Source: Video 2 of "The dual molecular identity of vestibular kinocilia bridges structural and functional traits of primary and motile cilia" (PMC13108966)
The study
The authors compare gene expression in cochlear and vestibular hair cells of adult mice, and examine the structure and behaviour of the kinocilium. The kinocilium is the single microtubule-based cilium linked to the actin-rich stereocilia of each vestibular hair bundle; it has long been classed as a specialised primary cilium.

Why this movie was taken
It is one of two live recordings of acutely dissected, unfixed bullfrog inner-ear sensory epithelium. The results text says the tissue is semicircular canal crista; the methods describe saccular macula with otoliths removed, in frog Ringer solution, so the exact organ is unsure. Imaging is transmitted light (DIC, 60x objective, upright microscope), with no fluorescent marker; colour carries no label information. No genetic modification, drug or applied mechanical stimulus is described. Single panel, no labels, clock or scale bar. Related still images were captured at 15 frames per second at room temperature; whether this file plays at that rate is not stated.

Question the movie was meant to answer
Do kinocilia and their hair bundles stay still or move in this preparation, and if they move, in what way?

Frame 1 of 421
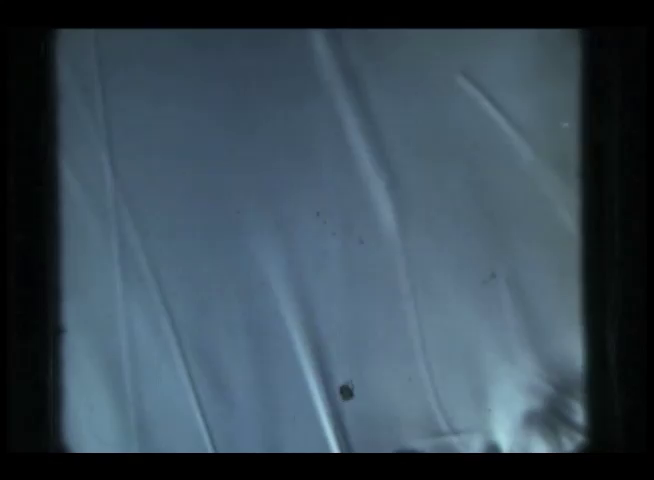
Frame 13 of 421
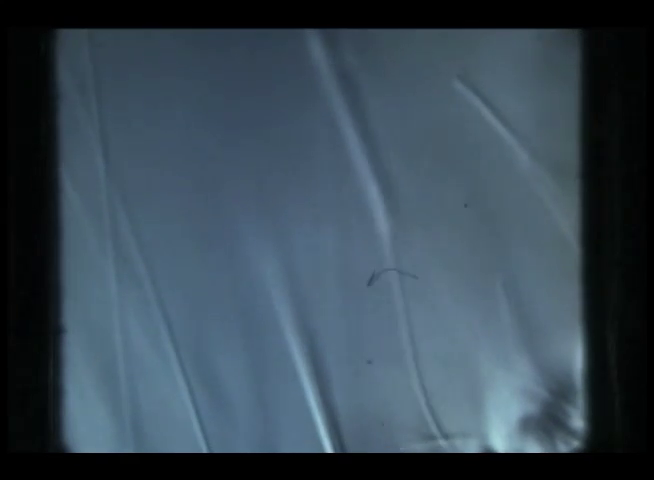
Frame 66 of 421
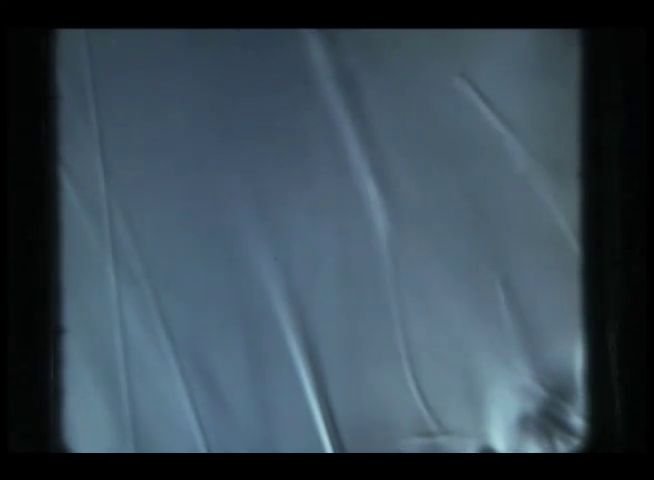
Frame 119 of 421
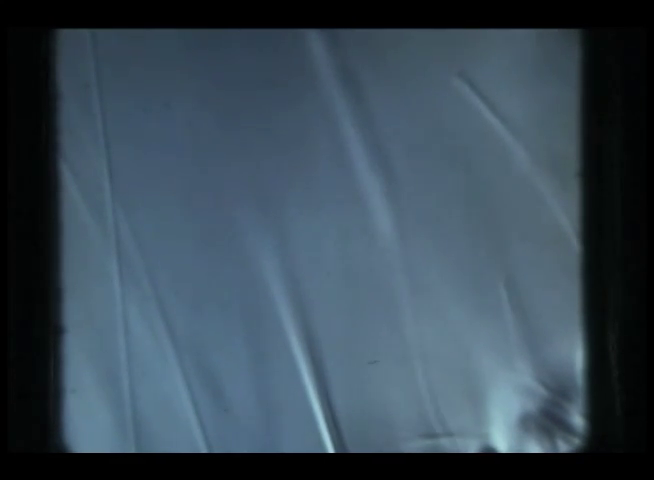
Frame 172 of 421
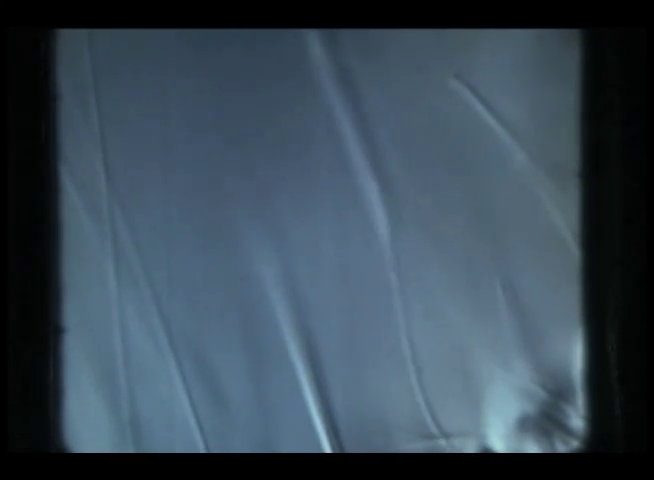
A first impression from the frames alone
One probable kinocilium beats rhythmically and without a pause, with no described stimulus. Seen: the thin segment repeatedly forms a sharp deep curve against the shaft (e.g. frames 25, 66, 85, 97, 121, 289, 373, 385, 406), is absent there between curves (73, 145, 157, 193), and appears as a strand on its far side (49, 271, 313, 325). The spacing is 9-15 file frames, about 35 cycles in all, while the short neighbouring process keeps its place. Established: the kinocilium has long been classed as a specialised primary cilium, which would not be expected to beat; active kinocilium movement has been reported in some fish sensory epithelia. Inference: axonemal dynein is the likeliest motor, but an oscillating hair bundle or local flow could also drive it.

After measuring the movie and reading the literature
Frog inner-ear kinocilium beats like a flagellum
In unfixed frog balance-organ tissue, one slender cilium whips rhythmically, its base leading its outer part in all 31 beats that could be timed, which is what the movie was published to show and what older work cited by the authors had described.

What has not been tested comes first: nobody blocked dynein, ATP, transduction or flow on this strand, and it carries no marker. The motor and even the label kinocilium are therefore inferred.

What is seen is firm. The slender process in mid-field beats. After removing the duplicate at every fifth file frame, its signal has 32 peaks, about 35 with those hidden by refocusing, at a period of 10.7 and later 8.5 unique frames. 'Without a pause' is nearly right: for about 40 unique frames focus moves away, and continuity there is inferred from a neighbour locked to the beat.

The useful new test is the shape of the movement. An oscillating bundle would tend to rock a strand as one piece. Here the part near the base leads the part further out in 31 of 31 measurable beats, by a median of 1.5-2 frames. This fits an internally driven cilium. Video 1 agrees in 6 of 7 measurable beats, with one against and three unmeasured. Its scene so resembles Video 2 that it may be the same cell, so the count is one strand for certain, two at most.

The field is not entirely still. The short neighbour moves 0.06 px in the first epoch and 0.20 in the second, close to jitter; two left structures move 0.26-0.41 px. One free-ended process at upper right swings about 2-2.7 px in step with the beat, within two frames in 29 of 31 beats. It looks passively driven, but that is untested. The thick shaft moves 0.3-1.1 px, and because the strand crosses it, this is weak support for the authors' statement that the beat moves the bundle.

This is the paper's own finding. Its text describes spontaneous flagella-like beating in Videos 1 and 2, Fig 7B shows stills, and TEM and gene expression are offered as its basis. It cites earlier reports in frogs and eels, and the view that beating marks deteriorating tissue. An eLife Insight repeats the claim. The result is real but not new.

Two cautions follow. The paper's 5-10 Hz cannot be recovered from the files: at the 15 frames/s given for the stills they would give 0.9-1.8 Hz, so the movies are slowed or the number came from elsewhere. And the organ is crista in the Results but saccular macula in the Methods. The deciding experiment is timestamped high-speed recording of one frog cell with dynein block compared with transduction block.

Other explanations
1. Hair-bundle oscillation by transduction channels (about 5%). It would tend to rock the strand as one piece; the strand shows a base lead in 31 of 31 beats. Persistence after EGTA was shown in mouse only; not done on these frog cells.
2. Local flow or pulsation driving a passive strand (about 5%). The short process moves little and a passive strand need not lead at its base. Against dismissal: other strands move 0.3-0.4 px and the upper-right process moves in step, and no beads were used.
3. Motile cilium of a non-hair cell, or a foreign flagellum (about 7%). No marker excludes it.
4. Artefact (about 1%): duplicates come every 5 frames, not 8.5-10.7; film-edge jitter at beat frequency is at most 0.16 px; positions change smoothly. The apparent stop at file ~251-271 is refocusing.
5. The rate step (10.7 to 8.5 frames) may be real or a change of camera rate; cannot tell without timestamps.

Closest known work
Nearest: PMC13108966 (source, opened): same movie, same conclusion. It cites Flock 1977 and Rüsch and Thurm 1990 for flagella-like kinocilia beating in frogs and eels, the latter only in deteriorating tissue, and Wu 2011 and Stooke-Vaughan 2012 for zebrafish (all four known here only through this text). What is left as new: only numbers for this strand (period, base lead, rate step) and the in-step movement of one neighbour.
PMC12190475 (preprint, passages opened): same observation.
PMC13143272 (eLife Insight, opened): restates whip-like motion of bullfrog kinocilia.
PMC3555896 (meeting abstract, opened): zebrafish otic vesicle; most cilia including kinocilia immotile, some motile cilia at the poles; differs in species, stage and conclusion.
PMC4660584 (abstract only): fly auditory cilia with axonemal dyneins; a parallel only.

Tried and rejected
Dropped or duplicated frames: strictly every 5th frame, out of step with the beat. Pause at file ~251-271: it is a refocus with fixed strands coming into view. Whole-field shaking: jitter at beat frequency 0.16 px or less at the film edge, though two left structures move 0.26-0.41 px. A first tracker gave larger upper-right amplitudes, 3.3-3.7 px; the template values are used. Shaft motion not accepted as clean proof of bundle deflection: the strand overlaps it and its phase varies along its length. First per-beat wave test timed only 4 of 14 late beats and its Video 1 window reached into the next beat, giving last-visible times with no base lead; rerun with per-epoch thresholds and a shorter window.

